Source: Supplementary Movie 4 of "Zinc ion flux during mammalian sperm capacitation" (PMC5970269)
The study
The authors use a fluorescent zinc probe to sort mammalian spermatozoa into classes of zinc distribution, called zinc signatures 1 to 4, and follow these during in vitro capacitation (IVC), the incubation that prepares sperm for fertilization. Most experiments use domestic boar sperm; the species is not stated for this movie but is probably boar.

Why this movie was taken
To view zinc labelling and movement in the same live spermatozoa after IVC. Left panel ("Zinc"): FluoZin-3 AM, a zinc ion probe, in green, acquired over 2.0 s; it appears to be a still image, as related movies needed stills because of long exposure and rapid photobleaching. Anything moving during the exposure can be blurred. Right panel ("DIC"): differential interference contrast video of the same field, output at 30 frames per second. On-screen labels mark two spermatozoa by the zinc class the authors assigned, Signature 2 and Signature 3. There is no printed clock, and the scale bar length is not stated.

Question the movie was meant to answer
How does each labelled spermatozoon move, if at all, and how does this compare with its zinc labelling?

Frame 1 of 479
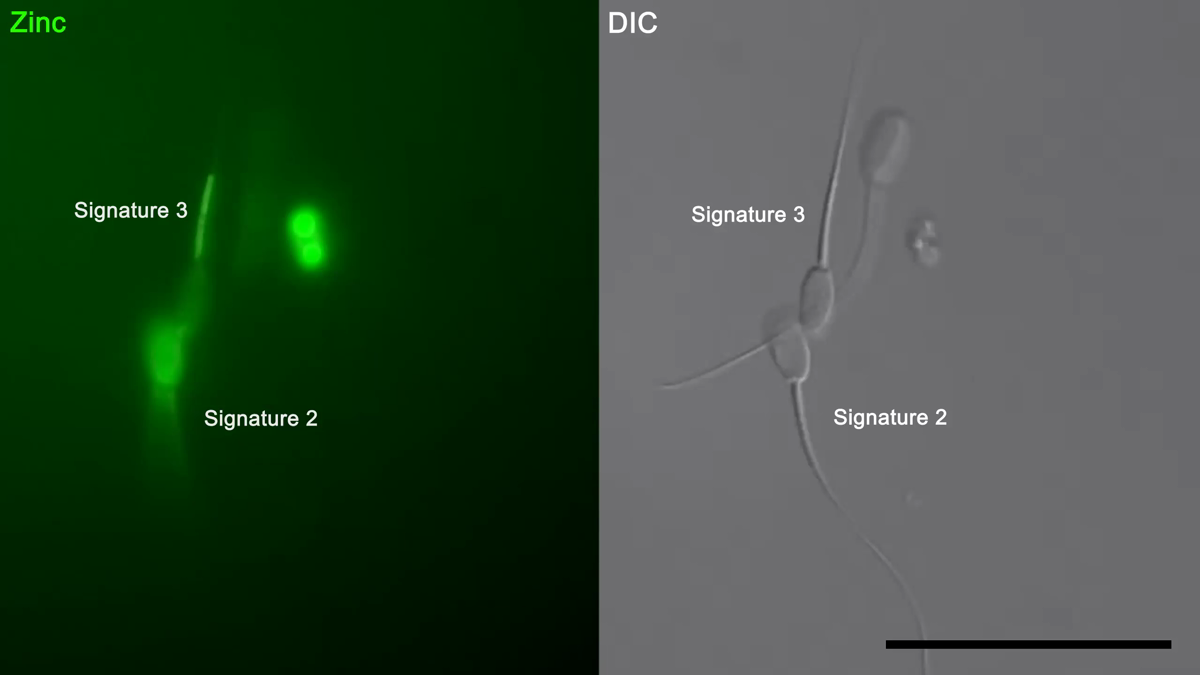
A mammalian spermatozoon joins a DNA-packed head, capped by the acrosome, to a flagellum whose midpiece is wrapped in mitochondria; dynein motors along the axoneme bend the tail. From other work, zinc loaded into sperm before and at ejaculation helps hold them quiescent, partly by restraining proton efflux. During capacitation, zinc loss accompanies alkalinization, calcium entry through CatSper and, in some cells, hyperactivated beating. The study's signatures trace this loss: signature 2 keeps zinc in head and midpiece, while signature 3 retains it mainly in the midpiece. The movie asks whether these states differ in motility.

After IVC, the two labelled sperm lie with their heads touching and tails pointing in opposite directions. The signature 3 sperm has a sharply outlined, FluoZin-3-positive midpiece and little head signal, so its midpiece probably stayed still during the 2 s exposure. The signature 2 sperm has a zinc-rich head, but its midpiece signal spreads into a faint fan, as a beating tail would produce, although defocus could contribute. Its flagellum is gently curved in DIC. A third, defocused sperm lies behind them, and the tail emerging beside the heads is probably its own. One frame cannot establish movement in any of them.

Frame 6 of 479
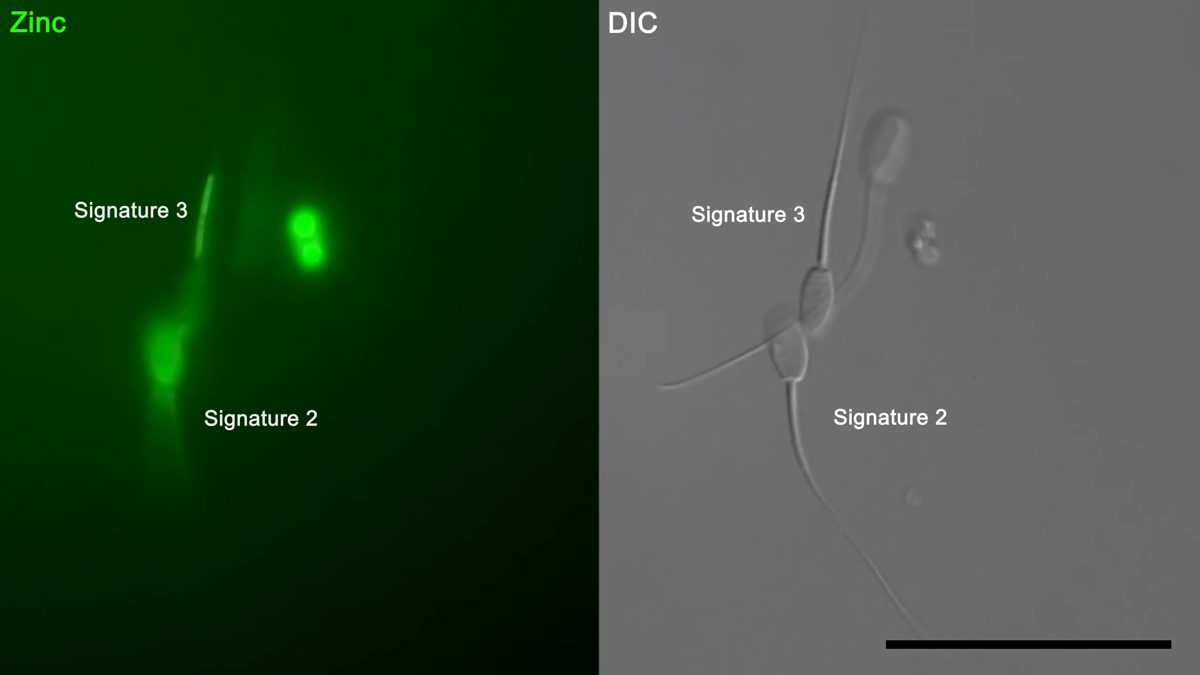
The signature 2 sperm is motile: dynein is bending its axoneme, and the flagellum takes a new shape in almost every frame while the head stays in place beside its neighbour. Over about 0.17 s, if playback is real time, the tail goes from an S-curve to a deep one-sided bend, then nearly straightens, and ends with the bend close to the midpiece and a straighter distal tail. Because the midpiece swings too, beating during the 2 s exposure is now the likeliest cause of its fanned FluoZin-3 signal. The beat is fast relative to the frame rate, so its frequency cannot be read, and hyperactivation cannot be judged from so few shapes.

The signature 3 sperm holds head, midpiece and tail still, matching its sharp zinc-positive midpiece. The defocused third sperm is also still. With its head held, probably by adhesion, the signature 2 sperm's beating yields no progress. The unchanging zinc still says nothing about ongoing zinc loss.

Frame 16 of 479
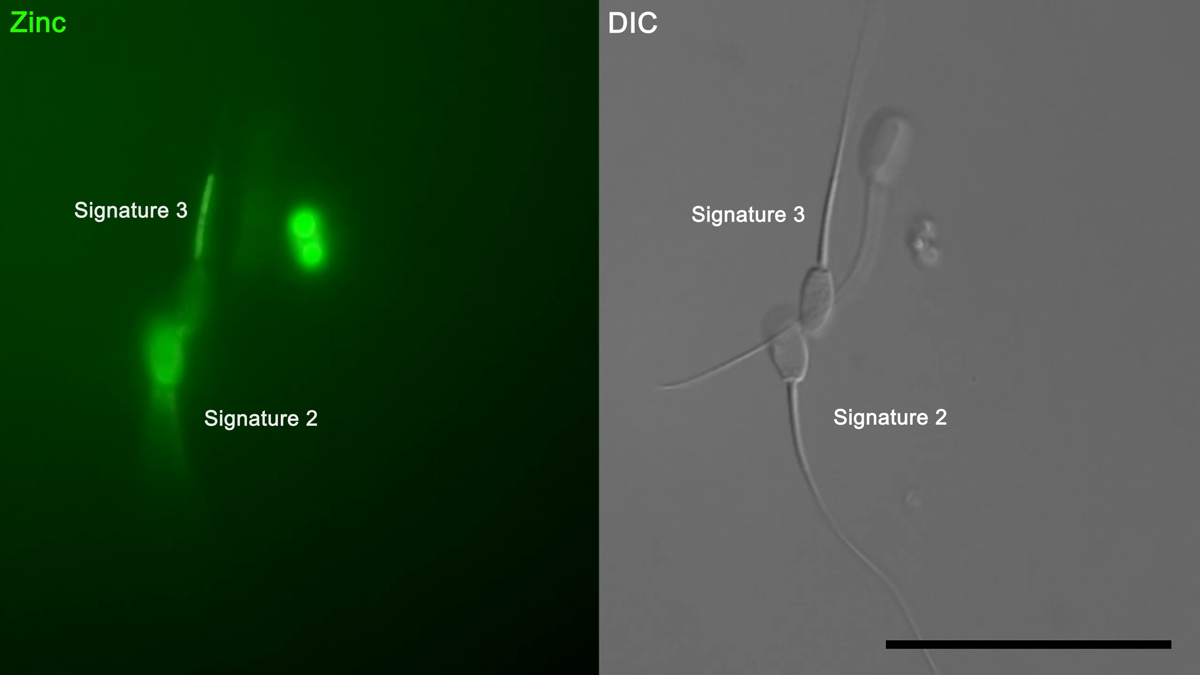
The signature 2 sperm keeps beating, so its dynein motors are still supplied with ATP and still switching between bending states along the axoneme. Over about 0.33 s, at real-time playback, its flagellum repeatedly shifts between a smooth arc and a straighter form. It ends as a shallow S, with a reverse bend in the distal tail, as expected if bends travel from the midpiece toward the tip, although successive bends cannot be followed at this sampling. The midpiece tilts with each change, matching its fanned zinc signal.

In these frames the proximal flagellum always curves toward the same side. An asymmetric beat could reflect calcium's effect on dynein, but the bends are moderate, and sparse sampling of a fast beat could mimic the bias, so this is not evidence of hyperactivation.

The signature 3 sperm remains straight and still. Its lower head zinc therefore does not come with motility here, though this pair cannot show whether zinc loss, cell damage or adhesion explains the stillness.

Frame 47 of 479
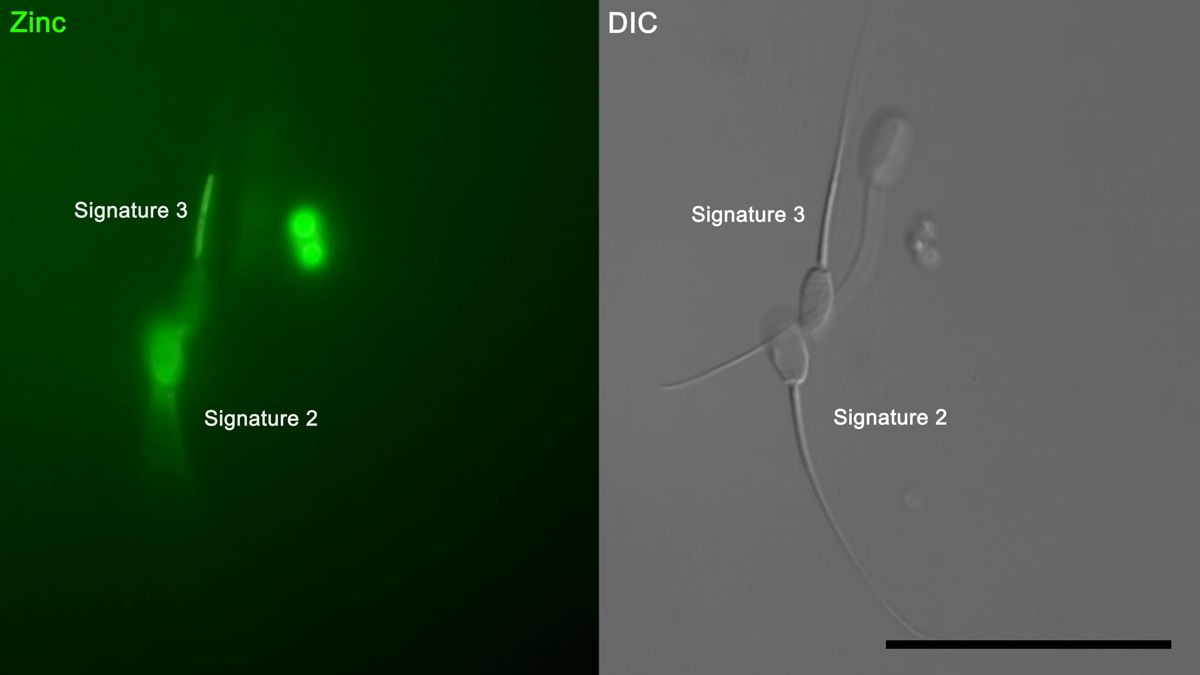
The signature 2 sperm sustains its beat for about another second at real-time playback, so its axoneme still has ATP and its dynein is still cycling. Its flagellum repeatedly takes up deep one-sided bends (frames 20, 28, 35, 38 and 44), S shapes whose distal tail turns the other way (frames 27, 32 and 43) and straighter forms, before ending in the present arc. In the deepest bend, at frame 35, the distal tail points about 60° away from the midpiece. From frame 32 to 35 more open S shapes and deeper bends alternate every frame, so one bend-and-open cycle takes about 67 ms or less. That sets a lower limit of roughly 15 beats per second if playback is real time, but the true frequency could be higher.

The proximal flagellum again curves toward one side, yet the fanned FluoZin-3 signal spreads to both sides of the head's axis. The midpiece may therefore have swung the other way during the exposure, though defocus could widen the fan.

The signature 2 head stays attached, so the beating gives no progress. The signature 3 sperm shows neither beating nor passive shaking, consistent with firm adhesion as well as an inactive flagellum.

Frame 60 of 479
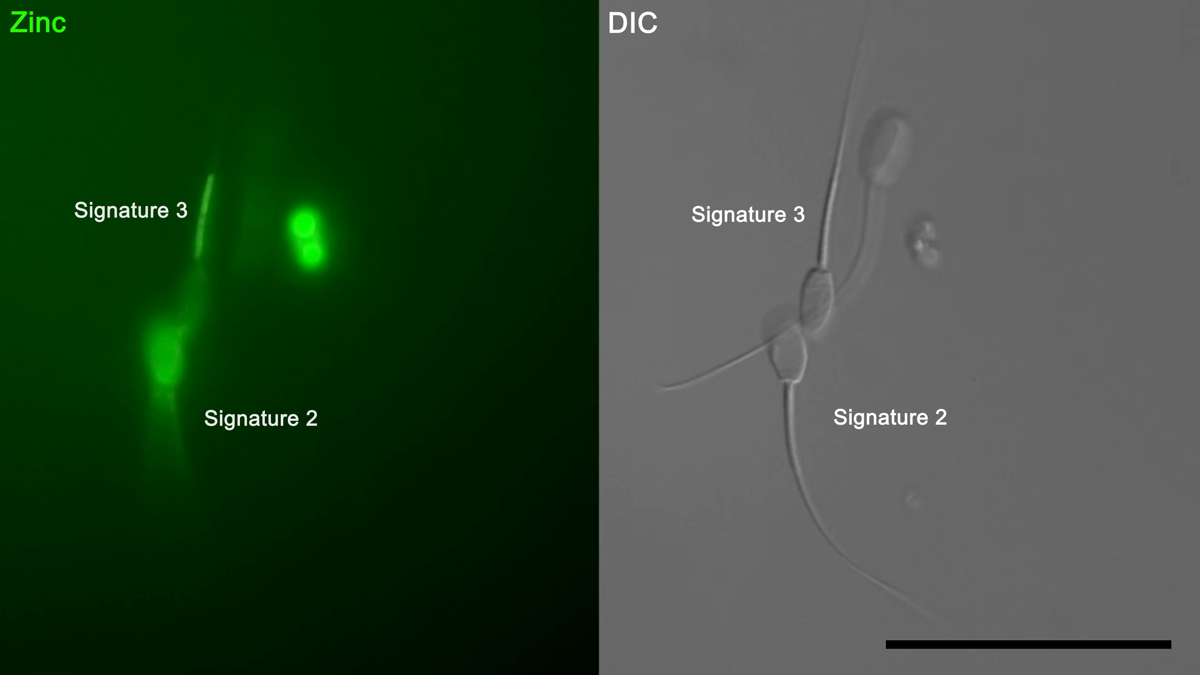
The signature 2 sperm keeps beating between straighter forms and deep bends of a size it had already reached, so nothing here shows the beat strengthening. Over about 0.43 s at real-time playback, its flagellum opens out, bends deeply at frame 52, straightens at 53, bends again from 55 to 58, is nearly straight at 59 and deeply bent at 60. It ends with a pronounced bend in the principal piece and a nearly straight distal tail that fades toward its tip, through either fast sweeping or leaving the focal plane. Opening and closing in two successive frames means dynein can redirect most of the tail within about 33 ms.

The midpiece lies almost along the head's axis when the tail is deeply bent and tilts toward the favoured side when the tail opens. Dynein activity is therefore probably out of step along the axoneme, with the base already returning while the bend sits farther out, as in a travelling wave.

This midpiece swing accounts for only part of the FluoZin-3 fan, because no clear swing to the opposite side appears. The attached head makes no progress, and the signature 3 sperm remains immobile.

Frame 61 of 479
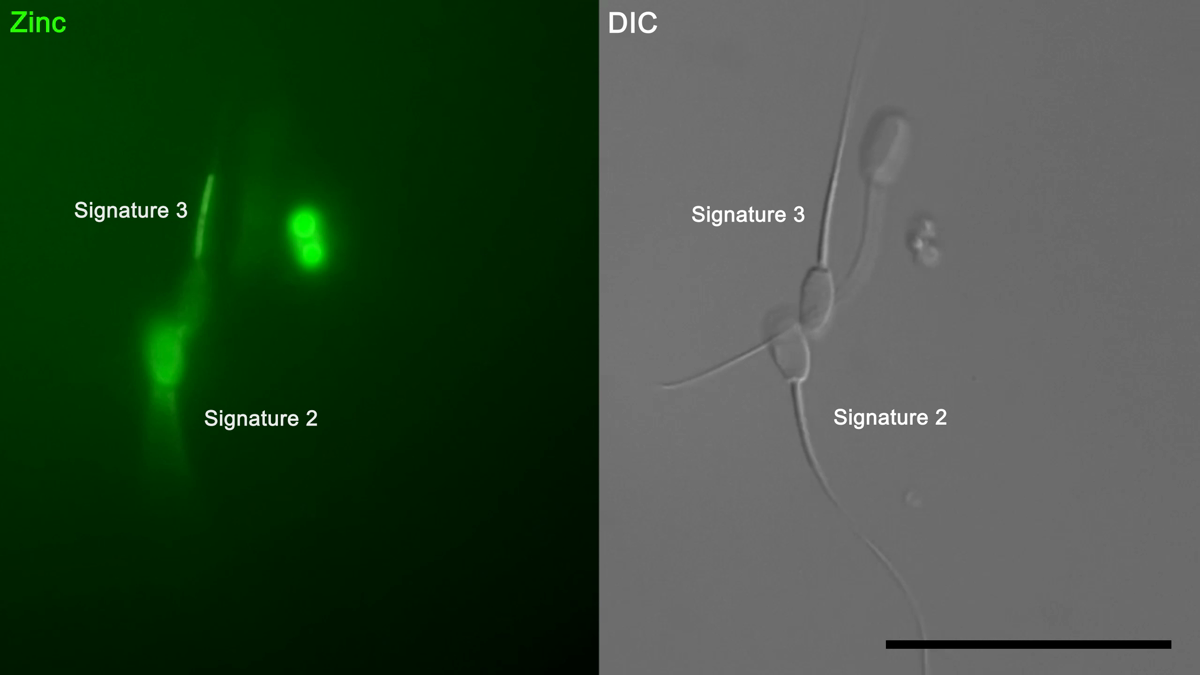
The signature 2 sperm appears in a shallow S in place of the deep bend, but this step is not a beat. The field's brightness jumps back to its opening level and the flagellum returns to its exact shape at frame 1, so a 60-frame clip restarts here. The evidence so far is therefore about 2 s of beating at playback speed, and the stillness of the signature 3 sperm has been seen for the same time.

The S itself still tells how the tail works. Its proximal part curves to the favoured side and its distal part the other way, so dynein-driven sliding is biased in opposite directions along the axoneme at one moment, as a travelling wave requires.

During the clip the neck swung with the flagellum by less than half the head's width, while the front of the head stayed beside its neighbour. The attachment therefore seems to act as a pivot with limited play. In other work, head-attached pig sperm with strongly asymmetric beats rotate around the attachment [PMC9019019]; this sperm only rocks.

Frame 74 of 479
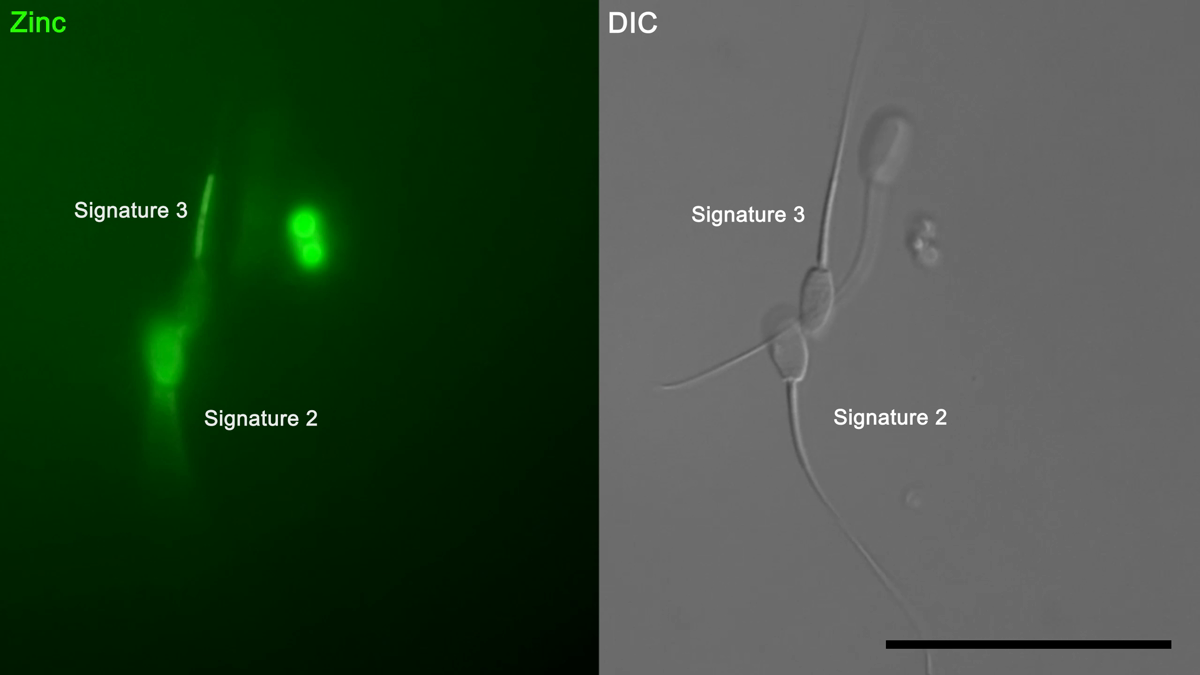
The signature 2 sperm's opening beats are shown again, so these 0.43 s add a closer look but no new beating time. Its flagellum leaves the shallow S for a hooked one-sided bend at frame 62, opens into straighter forms from 63 to 65, bends again by 67, and then alternates between arcs and more open shapes. It ends with the main bend in the proximal flagellum and a slight reverse bend far down the tail. No bend grows steadily across these frames, so they show an ongoing dynein-driven beat rather than the onset of hyperactivation.

The base and the distal tail work out of step: when the tail bends most, as at frame 67, the midpiece lines up with the head and the head's base shifts away from the side the tail favours; when the tail opens, both tilt back. This supports a pivoting attachment that takes up the flagellar torque without allowing progress. The signature 3 sperm neither beats nor is visibly dragged by this rocking.

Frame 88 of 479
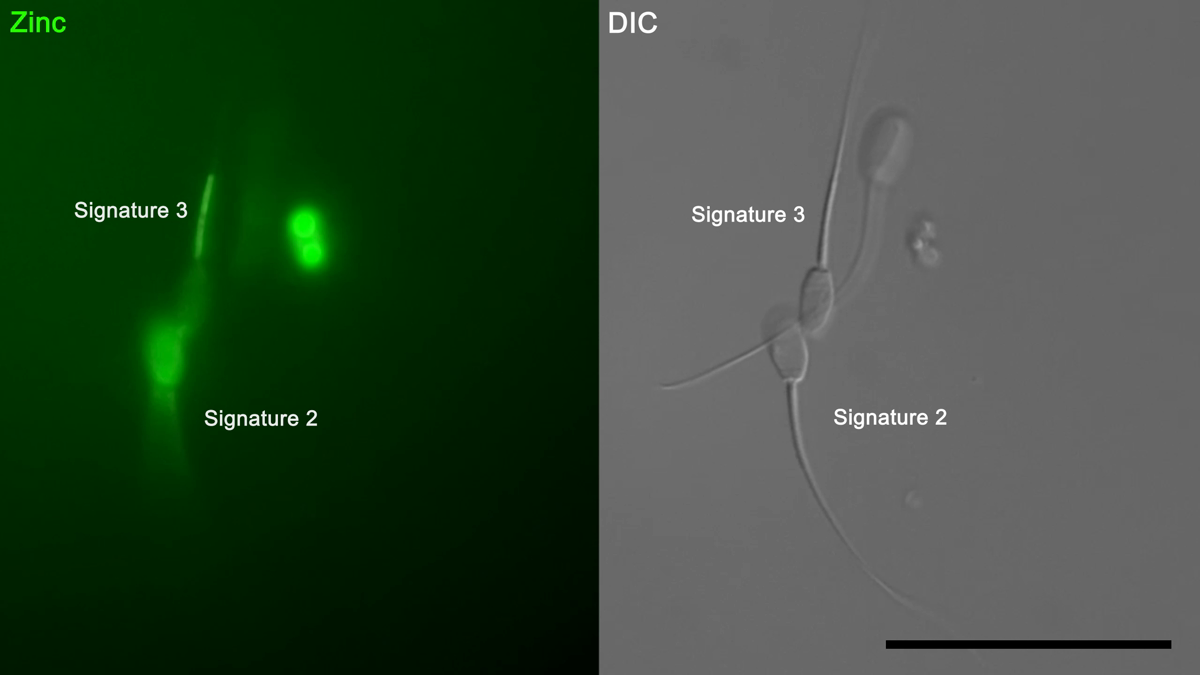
The signature 2 sperm's flagellum passes through larger changes here than in the first part of the clip, although these frames were shown before and add no new time. From a proximal bend with a slight reverse bend toward the tip, the tail straightens at a tilt, bends deeply at frame 80 and again at 82, and forms a clear S at frame 87. One frame later, about 33 ms at playback speed, it is a deep one-sided arc. Within that step the distal tail changes from curving away from the favoured side to curving toward it, so dynein must have reversed its sliding bias there at least once, with a missed cycle also possible.

The head's base leans toward the favoured side when the proximal flagellum straightens and swings back when the tail bends deeply, further supporting a pivoting attachment. The proximal flagellum keeps its bias to one side even in the S. A deep, one-sided beat could belong to hyperactivation, but 30 frames a second do not resolve the waveform well enough to decide. The signature 3 sperm is still immobile.

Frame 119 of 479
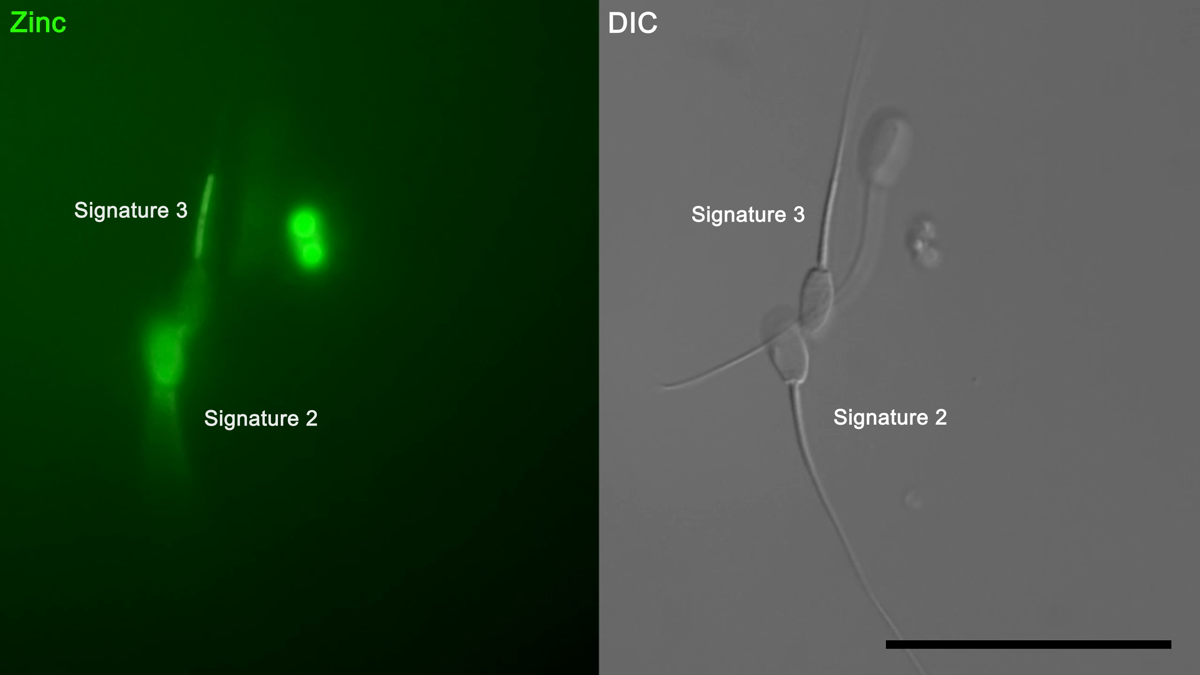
The signature 2 sperm's flagellum swings repeatedly between S shapes, straighter forms and deep one-sided bends, the fastest and largest beating in the clip. After an S at frame 89, the tail alternates nearly frame by frame between S shapes and deeper bends from 92 to 95, where the bend reaches about 60° from midpiece to distal tail. Deep bends return at 98, 104, 112 and 118, with S or open shapes between them, before the tail straightens at 119. Dynein is therefore redirecting the tail within about 33 ms at playback speed, and the beat is at least about 15 per second if playback is real time; the sequence cannot show bend speed or direction of travel.

The depth and one-sidedness of these bends leave hyperactivation open rather than excluded. In other work, the milder form of hyperactivation in pig sperm is bending mainly toward one side [PMC9019019], but no uncapacitated sperm is shown here for comparison.

These frames were all shown in the first pass, so they do not lengthen the record. The signature 3 sperm remains immobile while its beating neighbour stays tethered.

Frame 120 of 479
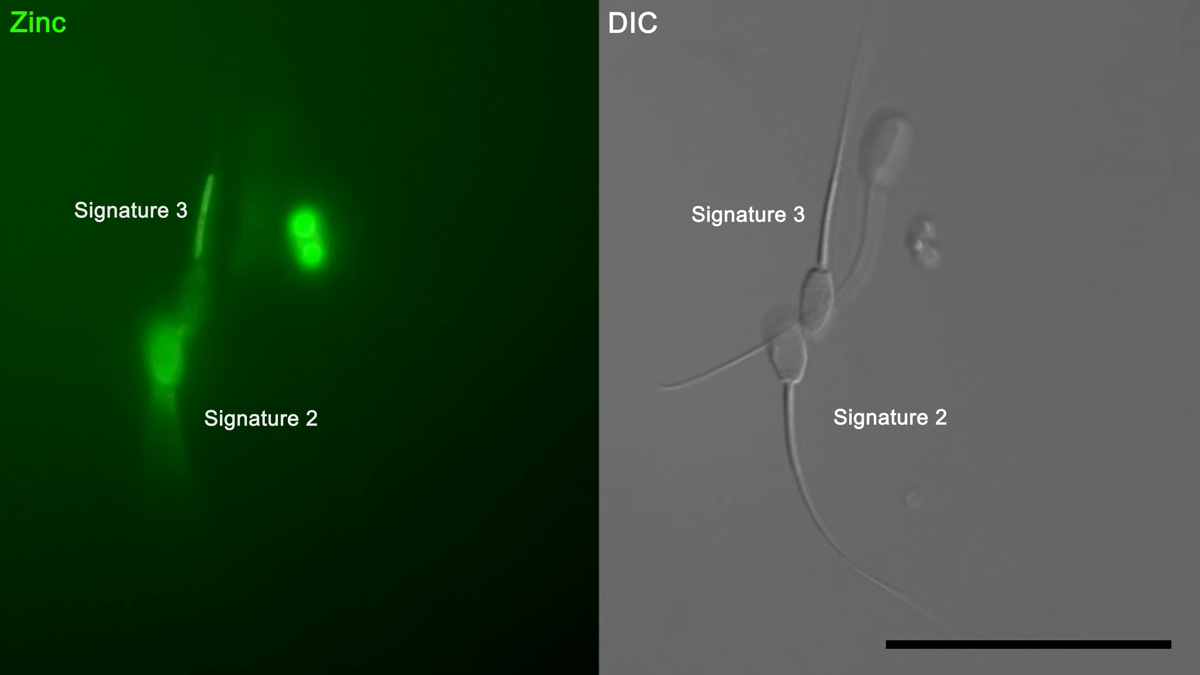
Within one frame, about 33 ms at real-time playback, the signature 2 sperm's dynein drives its flagellum from a nearly straight form into a deep one-sided bend. The curve is now concentrated in the principal piece, beyond a midpiece that has swung back almost in line with the head, while the distal tail is fairly straight and fades toward its tip. Because both frames lie inside the 60-frame clip, this is a real movement and not a splice. The tail had been deeply bent at frame 118 as well, so it opened and closed again in two frames, completing at least one cycle in about 67 ms.

This is the same posture as at frame 60, shown again, so the match says nothing about how regular the beat is. The head's base again shifts away from the favoured side as the tail bends, as expected if the attached head pivots under flagellar torque. The signature 3 sperm stays motionless beside it, so that torque does not visibly move its neighbour.

